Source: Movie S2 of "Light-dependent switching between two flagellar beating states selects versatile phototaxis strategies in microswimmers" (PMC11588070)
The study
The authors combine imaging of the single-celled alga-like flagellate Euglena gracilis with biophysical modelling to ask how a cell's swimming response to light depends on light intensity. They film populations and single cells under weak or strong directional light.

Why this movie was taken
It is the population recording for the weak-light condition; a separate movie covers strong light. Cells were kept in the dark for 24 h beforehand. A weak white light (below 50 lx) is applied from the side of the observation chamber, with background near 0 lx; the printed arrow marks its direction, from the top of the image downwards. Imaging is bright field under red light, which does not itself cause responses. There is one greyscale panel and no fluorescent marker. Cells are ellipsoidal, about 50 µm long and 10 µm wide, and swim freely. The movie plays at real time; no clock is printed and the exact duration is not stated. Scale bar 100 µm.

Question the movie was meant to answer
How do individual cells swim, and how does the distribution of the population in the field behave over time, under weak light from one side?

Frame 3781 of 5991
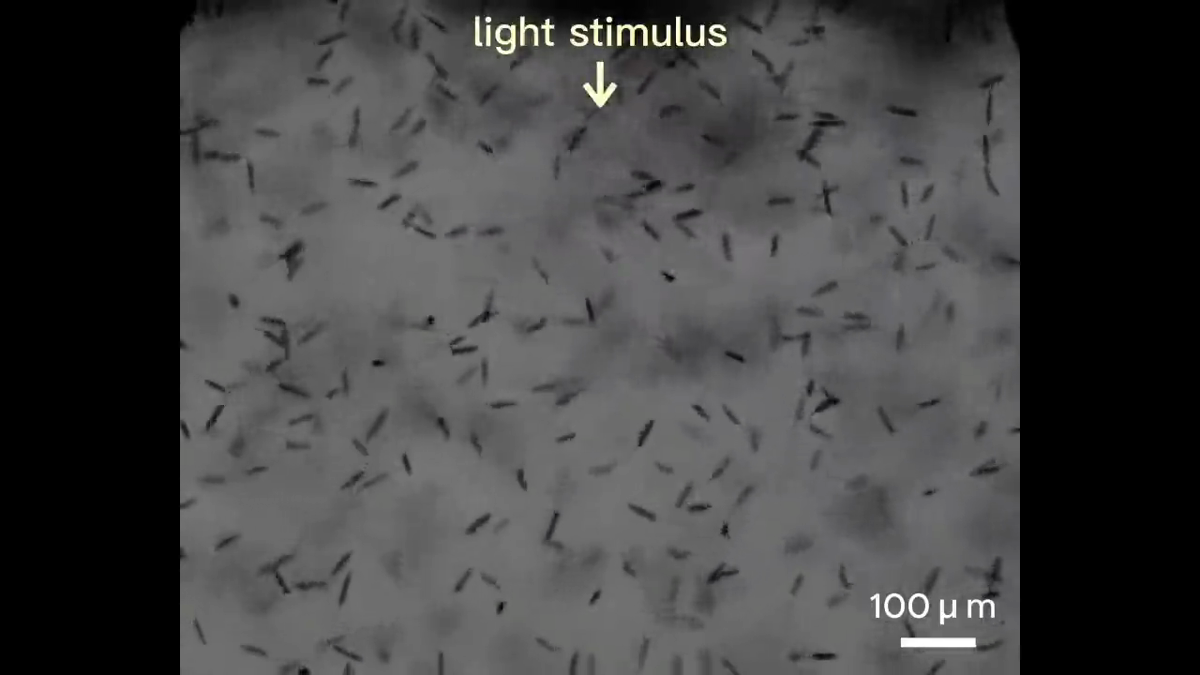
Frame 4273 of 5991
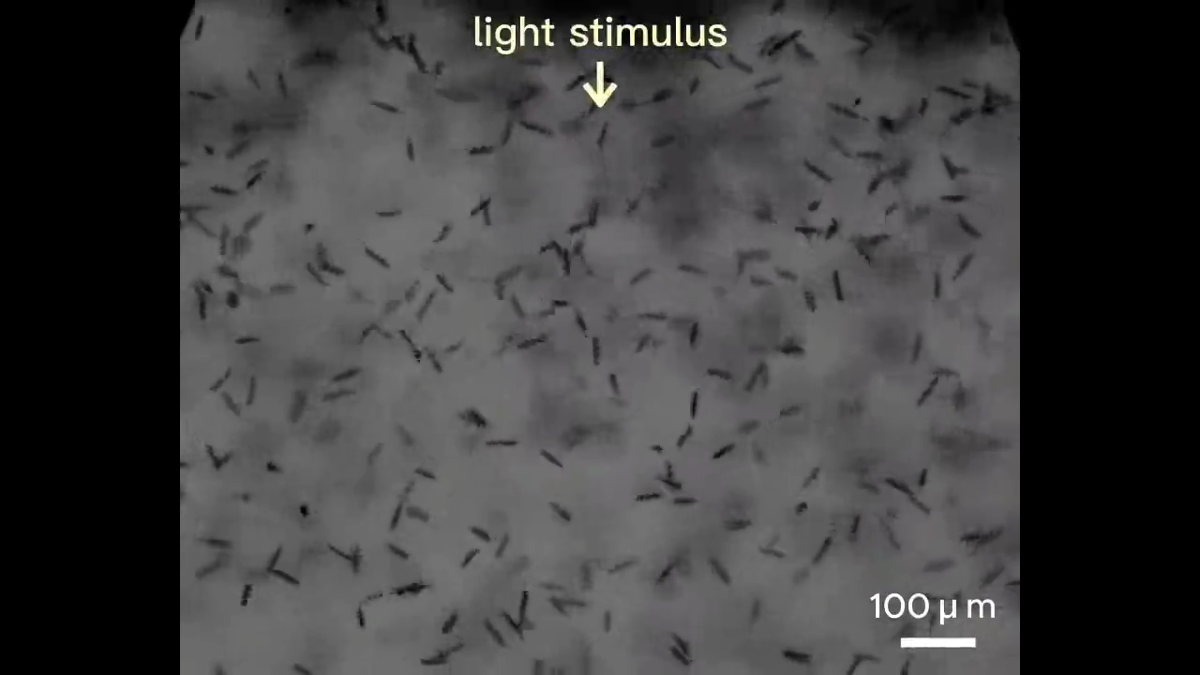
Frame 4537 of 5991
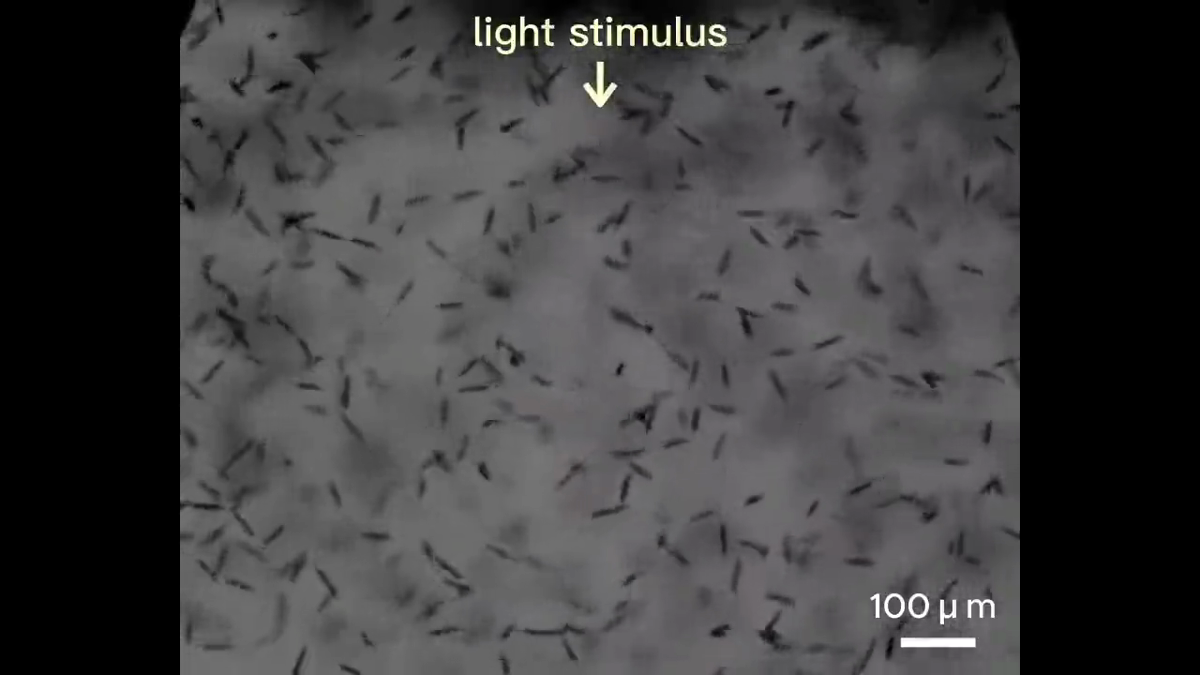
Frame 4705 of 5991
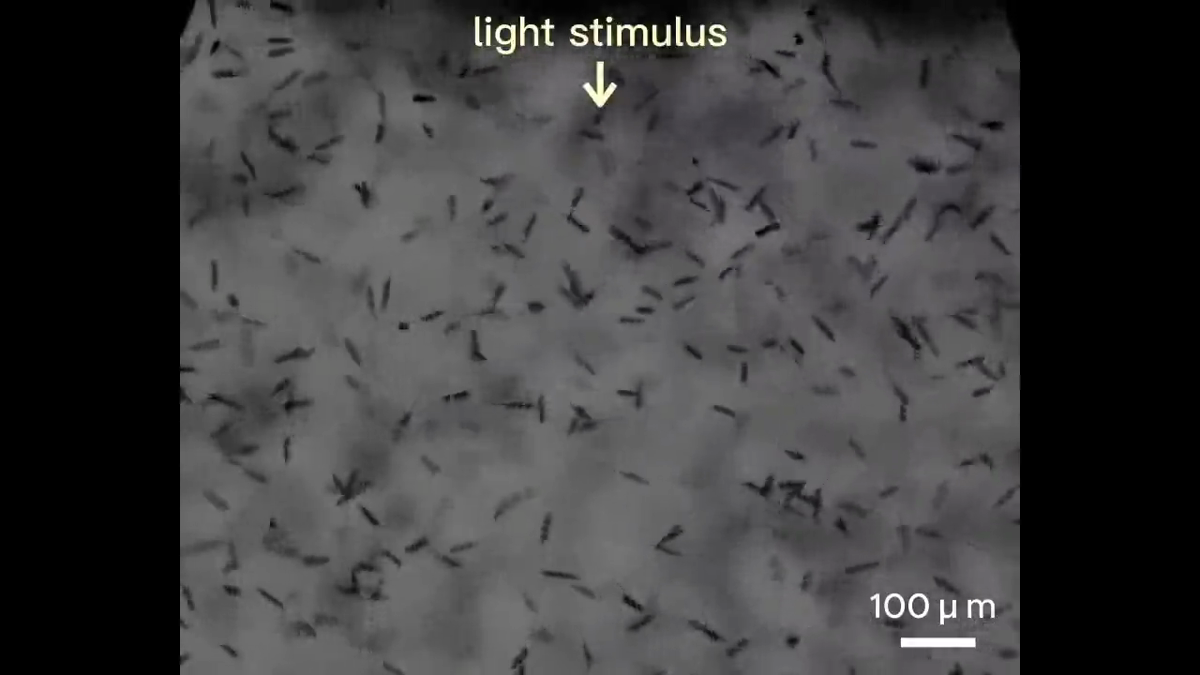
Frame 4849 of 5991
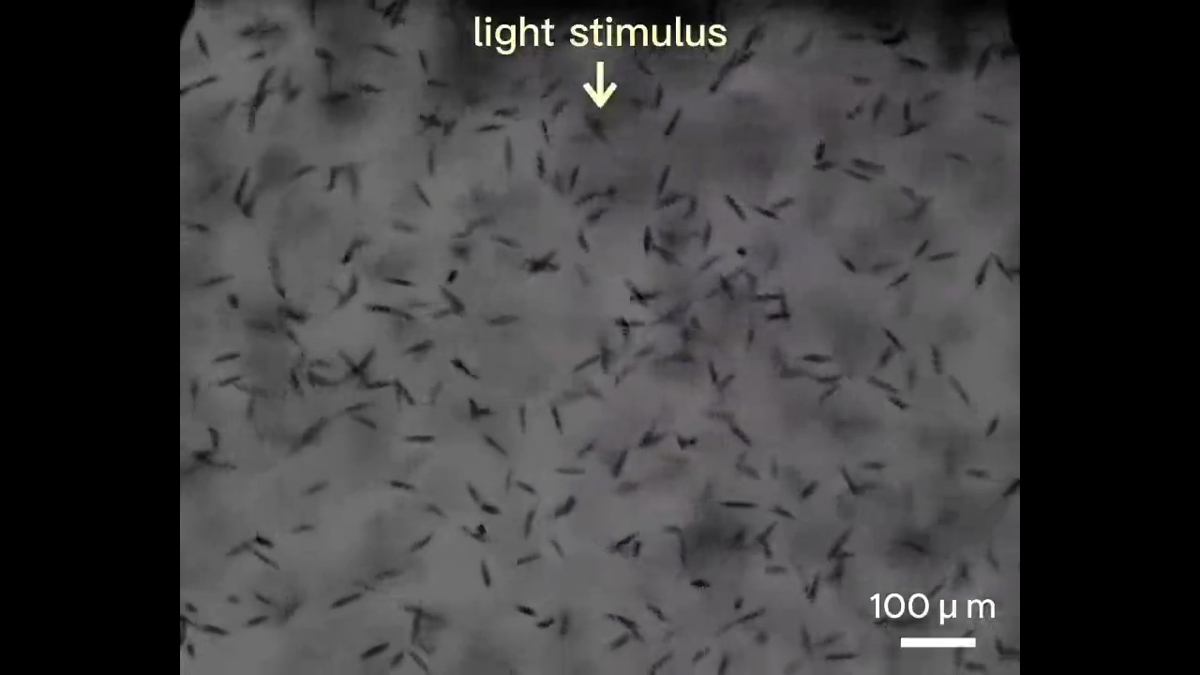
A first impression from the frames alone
The lean toward the light persists after the in-focus population stops growing. After about frame 4849 the in-focus count fluctuates near 200 and the lit-edge layer deepens only slightly, yet the notes still find mostly 54-62% of followed swimmers heading toward the source at equal speed both ways. In a closed layer at steady state, net flux toward a wall should fall to zero. Either cells return away from the light at other depths, or they are lost from view into the edge layer, or away-swimmers are under-followed. The many blurred bodies make a hidden return path plausible. If real, the population circulates in three dimensions instead of settling into a static gradient.

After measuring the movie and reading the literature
Euglena lean toward light while still accumulating
In one film, Euglena cells in weak side light keep a slight lean toward the lit side while total darkening of the field shows the crowd still growing until about the last minute, so the lean does not by itself call for a hidden return stream.

Euglena under weak side light swims as a noisy, biased random walk. The first reader saw the lean toward the light continue after numbers seemed to level off, and asked where the cells go. In this one film the lean is real, but levelling in the stated frames is not shown.

The limits come first. Depth-resolved tracking, switching the light off and calibrated absorbance are impossible here. In the last minute absorbance growth nearly stops (0.022±0.014 per 100 s) while the lean continues. About half the late flux toward the light is not matched by visible gain.

I measured displacement without linking tracks, because cells step about 40 px per decoded second. Image correlation gives a ring at about 54 µm/s, brighter on the lit side, in 30 of 30 twenty-second blocks, 11 of them late, one of those unusable. A separate point-pair histogram gives 0.55 and 0.62 moving toward the light late in the film. Drift falls from 10.1±0.9 to 5.8±0.75 px/s. Shuffling time destroys the ring, the ring is not displaced as bulk flow would require, and the strong-light movie reads in the opposite direction. The lean is diagonal, equally to the top and right; the paper's pooled orientations centre near the light axis, so this may be the alignment of one film.

Between frames about 4850 and 5860, absorbance, which includes blurred cells, rises 0.102±0.008 per 100 s, faster than before. Counts do flatten. Overlap hides 13% of cells early and 27% late in superposed frames, which explains only part of it. The view is a small part of a larger chamber, so zero net flux is not required while it fills.

Late, sharp and mildly blurred cells carry 0.37±0.04 absorbance units across y=250 against a visible gain of 0.18. Early, the figures are 0.21 and 0.155. The missing part could leave past the frame or into the nearly black edge; that is inferred. Strongly blurred bodies show no net drift to or from the light, though the method recovers planted drift. This neither shows a return stream nor fully excludes one.

The paper reports the weak bias (Fig. 2D, S6) and the accumulation (Fig. 2C, S5), limiting its statistics to 5 min because of light adaptation. The lean lasting beyond that at about half strength is a small extension from one film. Adaptation, crowding and poorer image quality are all untested causes of the decline.

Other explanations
1. Circulation with a return path at other depths (0.08). For: half the late flux is unbalanced, and the coarsest blur channel drifts toward light only 0.7±0.8 px/s early and 0.05±0.6 late, where planted blurred controls return 11.6 and 6.6. Against: that drift is about zero, not reversed; mildly defocused cells lean to the light (6.1±1.2, 4.7±0.75). The coarse channel's low speed (19-23 against 35-40 px/s in controls) suggests overlap or stale compressed background, so it is weak evidence either way. An earlier, uncontrolled measure of blurred cells gave unstable signs, including leftward drift.

2. A true plateau with the excess lost beyond the frame edge (0.1). For: last-minute slopes. Against: only about 60 s, and absorbance growth is at its fastest just before.

3. Exposure or lamp drift faking the darkening (0.05). Against: detections and blurred-channel contrast (0.62 to 3.58) also rise.

4. Tracking bias made the lean (0.01): two link-free methods find it.

5. Bulk flow (0.01): late ring centre is offset -0.26±0.34 px right and 0.11±0.39 px up, far below the 6 px/s mean drift. Small early offsets (0.9±0.3, 1.1±0.4) do not explain it.

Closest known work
PMC11588070 (source, opened in part): same movie; reports weak bias and accumulation, statistics pooled over the first 5 min. What is left: the lean lasting past 5 min at roughly half its early drift, in one film.

PMC5199022 (opened, passages): Ogawa et al. 2016, Euglena flux as a tactic term minus diffusion, J=0 at steady state. Same flux-balance argument; differs in bottom light, capillaries and densities rather than displacements. Nearest other paper.

PMC10063821 (opened, passages): Euglena bioconvection, a real 3D circulation. Differs: illumination from below; PMC5199022 says localised patterns are not seen in weak light.

PMC12478192 (abstract opening only; not opened): Euglena in light-defined enclosures.

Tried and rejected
Nearest-neighbour tracking was not used: a 40 px step per decoded frame is close to the late cell spacing. First STICS run failed for memory, redone. Region-split late STICS was too noisy; ring fit used instead. First blurred-cell moments were unstable; one ring-fit run stopped before the blurred channels, rerun with planted controls. My earlier statement that absorbance rises fastest to the very end was wrong and is narrowed to about 540 s. My earlier statement that counts flatten because of overlap is narrowed to 'partly'. Right/left absorbance growth was similar, so the diagonal lean has no matching sideways pile-up.

